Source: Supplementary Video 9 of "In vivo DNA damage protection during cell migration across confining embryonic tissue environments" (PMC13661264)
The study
The authors film neural crest cells migrating in living zebrafish embryos and ask how the cells and their nuclei cope with the tissue spaces they move through.

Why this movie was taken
It is one of the tests of nuclear envelope integrity. BAF binds DNA, so BAF-mCherry can gather where chromatin is exposed to the cytoplasm. Its mRNA was injected into one cell at the 4- to 16-cell stage, giving mosaic expression not restricted to neural crest. The embryo is Sox10::Kalta4;UAS-nls-emGFP, so green nuclear-localised GFP marks neural crest cells. Mid-trunk cells in the migratory region are shown. Left panel: overlay, GFP green and BAF-mCherry grey; middle: nlsGFP; right: BAF-mCherry. Maximum projections; anterior left, dorsal up. The methods give 1 min between time points for BAF imaging. Clock in hh:mm:ss; scale bar 10 µm. A title card opens the movie.

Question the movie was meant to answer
Where is BAF-mCherry in migrating trunk neural crest cells, and does its distribution change over time or with nuclear shape?

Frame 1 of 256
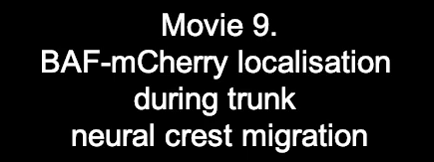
Trunk neural crest cells leave the dorsal neural tube and migrate ventrally, in zebrafish often as chains running between the somites and the neural tube and notochord. The nucleus is the largest and stiffest thing each cell must pull through these gaps. Actomyosin forces deform it, while the lamina and chromatin resist; in other cells squeezed through tight constrictions, the envelope can bleb and tear. BAF, a small DNA-bridging protein, normally shuttles between cytoplasm and nucleus and associates with chromatin and the inner envelope. At a rupture, cytoplasmic BAF binds the exposed DNA within minutes or less and recruits LEM-domain proteins and membrane to reseal it, so a tear should appear as a bright focus at the nuclear edge, perhaps with nlsGFP spilling into the cytoplasm. BAF also coats chromosomes as the envelope reforms after mitosis, so a bright signal there would not mean damage. Because BAF-mCherry is mosaic and not crest-restricted, only cells also carrying nlsGFP are informative, and at one-minute sampling very brief ruptures could be missed.

This opening frame is only the title card, so no cells are visible yet, and nuclear shape, BAF distribution and envelope state remain unknown.

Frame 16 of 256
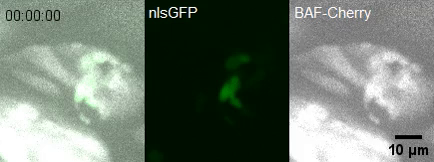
At the start of imaging, the neural crest nuclei are already strongly shaped, as expected if their cells are fitting into narrow gaps between tissues. The brightest nlsGFP signal, about 11 µm long, is bent or forked, with an arm pointing ventrally and posteriorly; it could be one deformed nucleus or two overlapping in the projection. A fainter, elongated nucleus lies just dorsal to it. Both hold most of their nlsGFP in compact shapes, but a thin ventral process and a streak running dorsal-posteriorly from the brighter nucleus also carry it weakly. As this faint signal is there from the outset, it may simply be newly made or not yet imported protein, and it cannot by itself be read as a leak.

BAF-mCherry is spread through many cells, including elongated neighbours without clear nlsGFP, as mosaic expression predicts. It overlaps the crest nuclei in a broad, patchy pattern, brighter around the ventral nucleus, but surrounding cells probably contribute. No isolated focus stands out at a nuclear edge. This is a baseline: only a patch that later appears or persists with a nucleus would suggest exposed chromatin.

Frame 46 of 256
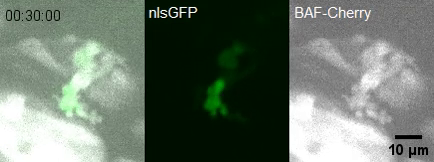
The leading crest cell first draws its forked nucleus back, then drives it ventrally, and the nucleus changes shape to follow. Over the first 10–12 minutes its front and rear both move dorsally, by about 3–4 µm, of which roughly 1.5 µm is shared with the surrounding tissue. The posterior arm then withdraws while the anterior arm advances, and by 30 minutes the front lies 5–6 µm ventral of its most withdrawn position. At 27–29 minutes the rear also slides about 2 µm ventrally and the front becomes swollen and knobbly, but by 30 minutes the rear is already starting to slip back. This suggests a pulse of squeezing, probably by actomyosin, driving contents through a gap, although overlapping nuclei remain possible.

A broad BAF-mCherry patch overlies the nuclear rear from about 10 minutes, while the advancing lobe is rich in nlsGFP but poor in BAF. When the rear slides forward at 28 minutes the patch stays behind, largely outside the nucleus. It therefore probably belongs to cytoplasm or an overlapping neighbour, not to exposed chromatin. The posterior knob is at most slightly brighter in BAF than the nucleus around it, and similar to beads in the ventral process, so it is not a convincing tear.

The thin ventral process carries both markers faintly, extends posteriorly and then becomes beaded.

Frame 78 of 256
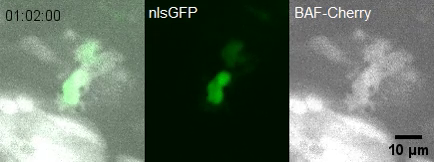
The leading crest cell has stopped advancing and is withdrawing its front, and its nucleus relaxes into a more compact shape. The nuclear rear completes its slide back within a couple of minutes, undoing the brief forward pulse. The posterior ventral process shortens to a small, faint body by 41–46 minutes and is almost gone by 51. The nucleus loses its knobs within about five minutes, becomes a smooth rod, and its ventral tip draws back by about 4 µm, of which nearly 1 µm is shared with the surrounding tissue. By 62 minutes it has two rounded lobes with a waist between them. Perhaps a failed protrusion removed the forward pull, while a constriction, or a second overlapping nucleus, accounts for the waist.

As the nuclear rear slips back, it lies once more under the stationary BAF-mCherry patch, which straddles the nuclear edge and fades until BAF is similar in both lobes by about 42 minutes. That the nucleus moves in and out of it supports a source outside the nucleus. No separate edge focus accompanies the shape change; overall dimming, possibly bleaching, could contribute. nlsGFP stays concentrated in the nucleus, so there is no sign of a sustained leak, while short BAF-filled protrusions show the cell still probing its surroundings.

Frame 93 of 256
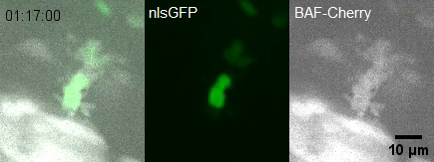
The leading crest cell barely migrates: its nucleus ends only about 1.5 µm further ventral after 15 minutes, and about half of that is shared by the surrounding tissue. Its main activity is reshaping. The dorsal lobe is the fuller one in the first minutes; by 77 minutes the ventral lobe is as wide or wider and the waist is shallower. This reciprocal change fits one nucleus shifting its contents across a soft constriction, although two nuclei sliding over each other would look similar. Short, changing protrusions filled with BAF-mCherry but almost no nlsGFP extend around the front, including a branched one on the ventral-posterior side at 77 minutes, so the cell is probably testing routes before committing its nucleus.

BAF-mCherry stays patchy across the cell body with no lasting focus at the waist or nuclear edge, and nlsGFP remains nuclear, so this modest reshaping gives no sign of rupture. The signal's low contrast could hide a small one.

Dorsally, the fainter nucleus gains a posterior spur, or partly overlaps another nucleus. Further nlsGFP-positive nuclei appear dorsal and posterior, perhaps following crest cells, though a focus shift could also reveal them.

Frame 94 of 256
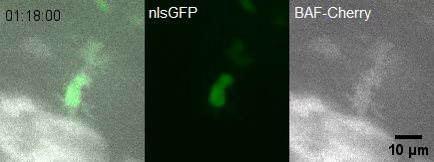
The leading crest cell and its nucleus stay essentially in place over this minute, so there is no new migratory step. BAF-mCherry drops abruptly, by over 40% in the crest cell, but it also falls in the dorsal crest cells, an unlabelled neighbour, the bright ventral tissue and even the background, and nlsGFP dims by about a third. Unrelated cells would not all lose BAF within a minute, so this is probably a change of focus or acquisition, not BAF leaving chromatin.

The nucleus now looks like a smooth, bent rod, with its dorsal end curving posteriorly and its waist less distinct. That continuity fits one bent nucleus slightly better than two overlapping ones, although lower contrast could hide the boundary. The branched ventral-posterior protrusion is reduced to faint, thin streaks; whether the cell retracted it or it merely fell below detection cannot be told.

nlsGFP remains nuclear and no BAF focus appears, but with BAF contrast now lower, missing a small focus is easier. BAF brightness should not be compared across this step.

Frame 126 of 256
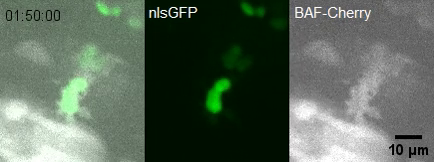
The leading crest cell spends this half hour probing more than migrating: its nucleus ends only about 2 µm further ventral, most of it shared with the surrounding tissue, and stays a bent rod with a shallow waist. Its ventral-posterior process reaches out by 83 minutes, is bulb-tipped at 89, shortens by 94, re-extends as a thin beaded strand at 99–105, then becomes a blunt wedge by 110. Such cycles suggest actin-driven protrusions failing to gain stable adhesion, so little pull reaches the nucleus.

BAF-mCherry is visible again across crest and other cells by 83 minutes, supporting a brief focus or acquisition change at 78. It fills the cell body and protrusions, with no persistent focus at the bend or edge. nlsGFP remains mostly nuclear, so sustained bending produces no detectable rupture here.

Dorsally, the faint nlsGFP signal resolves into two bodies, most likely two neighbouring nuclei, although a deeply lobed one remains possible.

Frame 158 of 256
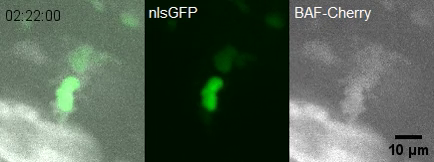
The leading crest cell stays stalled, but its nucleus keeps being remodelled. The bent rod seen at the start becomes knobbly by 131 minutes, with an anterior shoulder and a clear waist below the dorsal lobe, then shortens into two broad lobes by 142. Such changes without net advance suggest local squeezing by actomyosin or neighbouring tissue, though two overlapping nuclei remain possible.

The ventral-posterior protrusion disappears by 115 minutes, returns with a bulbous tip at 126 and is gone by 131. The straight ventral process persists, perhaps making it the better-anchored route.

BAF-mCherry fills the cell body and protrusions without a lasting edge focus, even while the nucleus is most lobed. Its dimming around 126–131 minutes is shared with other cells. nlsGFP remains mainly nuclear, with only the familiar weak signal in the ventral process.

The following nucleus narrows, then rounds up closer to the leader. Its posterior companion becomes a thin streak, so my reading of it as a second nucleus is less secure; it could be a process.

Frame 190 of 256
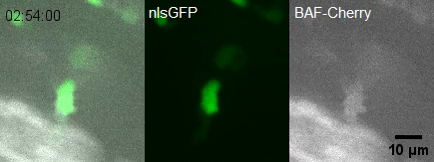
The leading crest cell compacts its nucleus and draws up its rear, a small step rather than a breakthrough. The dorsal lobe stays bent until about 158 minutes, then shortens and merges with the ventral lobe, leaving a straighter, blocky rod by 174. The nuclear rear moves about 2 µm ventrally and the front slightly less, while the surrounding tissue hardly moves, perhaps through rear contraction. The joining of the lobes favours one nucleus. The straight ventral process, faintly nlsGFP-positive, lengthens by several micrometres from about 163 minutes, so this route is probably gaining purchase.

BAF-mCherry still fills the cell body and short posterior protrusions without an edge focus. It fades more in dorsal cells than in the leader, so focus probably contributes. The following nucleus also dims and loses contact with the leader, and its posterior streak blends into a dim posterior half.

Anterior-dorsally, a round nlsGFP body appears from about 144 minutes; a second emerges beside it from 151 and the two are distinct by 155–158, after which the first fades. A faint BAF-mCherry patch overlies the round body, so this cell carries both markers, but BAF does not sharpen as the bodies separate. Division, fragmentation or two nuclei moving apart are all possible.

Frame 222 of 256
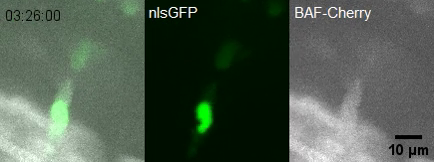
The leading crest cell finally makes a decisive nuclear step. Its nucleus creeps ventrally by 2–3 µm until 185 minutes, broadens at the front and stalls, then jumps 4–5 µm within about three minutes, from 202 to 205. The follower and ventral tissue do not move with it, so this is not tissue drift. The rear leads: by 204 it has moved its full distance, while the front has covered only part, so the nucleus is briefly shorter and more compact. A minute later the front reaches out as a thin hooked tip beside the long-lived ventral process. A posterior notch with a small front lobe precedes the jump. This order fits a squeeze from behind, probably actomyosin contraction, forcing the front into a gap, although a pull from the anchored front could add to it. The side spikes disappear and a tapered tail trails behind, so the nucleus has moved forward within the cell.

The tail contains BAF-mCherry and faint nlsGFP. Cytoplasmic nlsGFP rises only slightly for a few minutes and the nucleus stays bright, arguing against a major leak, though the brightest nuclear signal is saturated and a small one could be missed. No BAF focus appears, although bright ventral tissue now overlaps the nuclear front and could hide one.

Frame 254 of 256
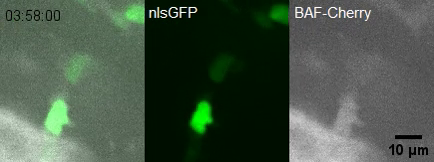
The leading crest cell fails to hold its nuclear advance. The hooked tip is gone by about 208 minutes and the nucleus recoils dorsally by nearly 2 µm by 210. Afterwards it drifts ventrally by just under 2 µm, while the follower, dorsal cells and edge of the ventral tissue all shift ventrally by about 4 µm. If that is shared tissue drift, the leader's nucleus has slipped back a further 2 µm relative to its surroundings, so my "decisive" step was largely reversible. The shortening tail fits the nucleus moving rearward within the cell, although rear retraction is also possible.

A thin posterior side process, filled with BAF-mCherry and faintly nlsGFP-positive, grows out at about 212–214 minutes, and a few minutes later the nucleus forms a pointed shoulder at its base that persists to 238. Because the process comes first, perhaps actomyosin is drawing the nucleus toward this branch while the ventral process still competes.

BAF-mCherry shows no focus at the shoulder, nor at the now less obscured front, and nlsGFP stays nuclear: again deformation without detectable rupture. Another bright nlsGFP-positive cell enters dorsal-posteriorly by 233 minutes.

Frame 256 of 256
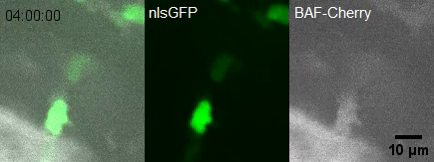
The leading crest cell makes no new step in these last two minutes: its nucleus keeps its position and notched outline, and the posterior shoulder becomes at most slightly blunter, a change too small to call a release. The short BAF-filled side process still sits at the shoulder and the faintly nlsGFP-positive ventral process remains, so the cell probably ends still held between two competing routes.

BAF-mCherry is spread through the cell body and protrusions, without a focus at the shoulder or notch, and nlsGFP stays concentrated in the nucleus. Over four hours, this nucleus was bent, lobed, hooked and partly relaxed without BAF visibly gathering at its edge. The simplest reading is that its envelope tolerated these deformations without a lasting, detectable rupture. That is one well-followed cell, though, with low BAF contrast and one-minute sampling, so small or quickly repaired tears cannot be excluded.

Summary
Trunk neural crest cells migrate by extending protrusions and pulling a large nucleus through tissue gaps, probably with actomyosin force. The most ventral bright cell here mostly stalled and reshaped its nucleus. The forked nucleus first drew back dorsally over 10–12 min, then pushed ventrally 5–6 µm by 30 min, with a brief forward slide of its rear at 27–29 min that reversed. By 62 min it had partly withdrawn into two lobes joined at a waist, and by 110 min it was a bent rod; most of its net movement between these times was shared with the tissue. Side protrusions came and went while a straight ventral process became long-lived. By 174 min the lobes had merged into a blocky rod, favouring one nucleus over two overlapping ones. Between 202 and 205 min the nucleus jumped 4–5 µm, rear first, and briefly formed a hooked tip, then recoiled. It ended at 240 min notched, with a posterior shoulder. The follower's nucleus changed shape but made no comparable jump. nlsGFP stayed concentrated in nuclei while BAF-mCherry filled cell bodies and protrusions, consistent with nuclear envelopes that deform without prolonged leakage.

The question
The movie answers partly. In the well-followed crest cell, BAF-mCherry is spread through cell body, nucleus and protrusions (62, 110, 174 and 240 min; frames 78, 126, 190 and 256). A broad patch overlay the nuclear rear from about 10 min, but at 28 min (frame 44) the nucleus slid out from under it while the patch stayed in place, so it was probably cytoplasm or a neighbour, not BAF on chromatin. It faded by about 42 min; later brightness changes were largely shared with other cells, suggesting focus or bleaching. No lasting edge focus accompanied the waist, bend, hook or shoulder, so I saw no consistent redistribution with nuclear shape. This argues against sustained, detectable rupture. Low contrast, projection, bright ventral tissue and one-minute sampling could hide small or brief tears: a roughly micron-wide focus would have needed extra signal comparable with the nuclear average to stand out clearly. No known rupture shows that this reporter would reveal one here.

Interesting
First, the nucleus jumped ventrally at 202–205 min, its rear moving before its front had finished, and then recoiled by nearly 2 µm. A side process grew out posteriorly before the nucleus formed a shoulder at its base. Rear contraction may have driven the jump, and competing protrusions or failed adhesion the recoil. Confidence is high for the jump and recoil, moderate for the later slip relative to drifting tissue, and low for the cause. Imaging actin, myosin and adhesions, then laser-cutting one process, would test it.

Second, the two lobes at 62 min became one rod by 174 min, so this nucleus may tolerate and recover from constriction. Confidence is moderate, because overlapping nuclei are not fully excluded. Three-dimensional imaging with histone and lamin markers, plus altered lamin levels, would test it.

Third, weak nlsGFP occupies the cell's processes from the start and remains at 240 min, usually at about 0.12–0.25 of the nuclear level, while the nucleus itself more than doubles in brightness. In the study's nlsGFP recording of another migrating trunk crest cell (Supplementary Video 7), processes carry a similar fraction, with no clear step as the nucleus deforms. Newly made or incompletely imported protein is therefore more likely than a leak, though an earlier leak or a neighbour's signal is not excluded. Confidence is high for the signal, moderate for its origin. A membrane marker, photobleaching of the process and deliberate laser rupture would help separate these.

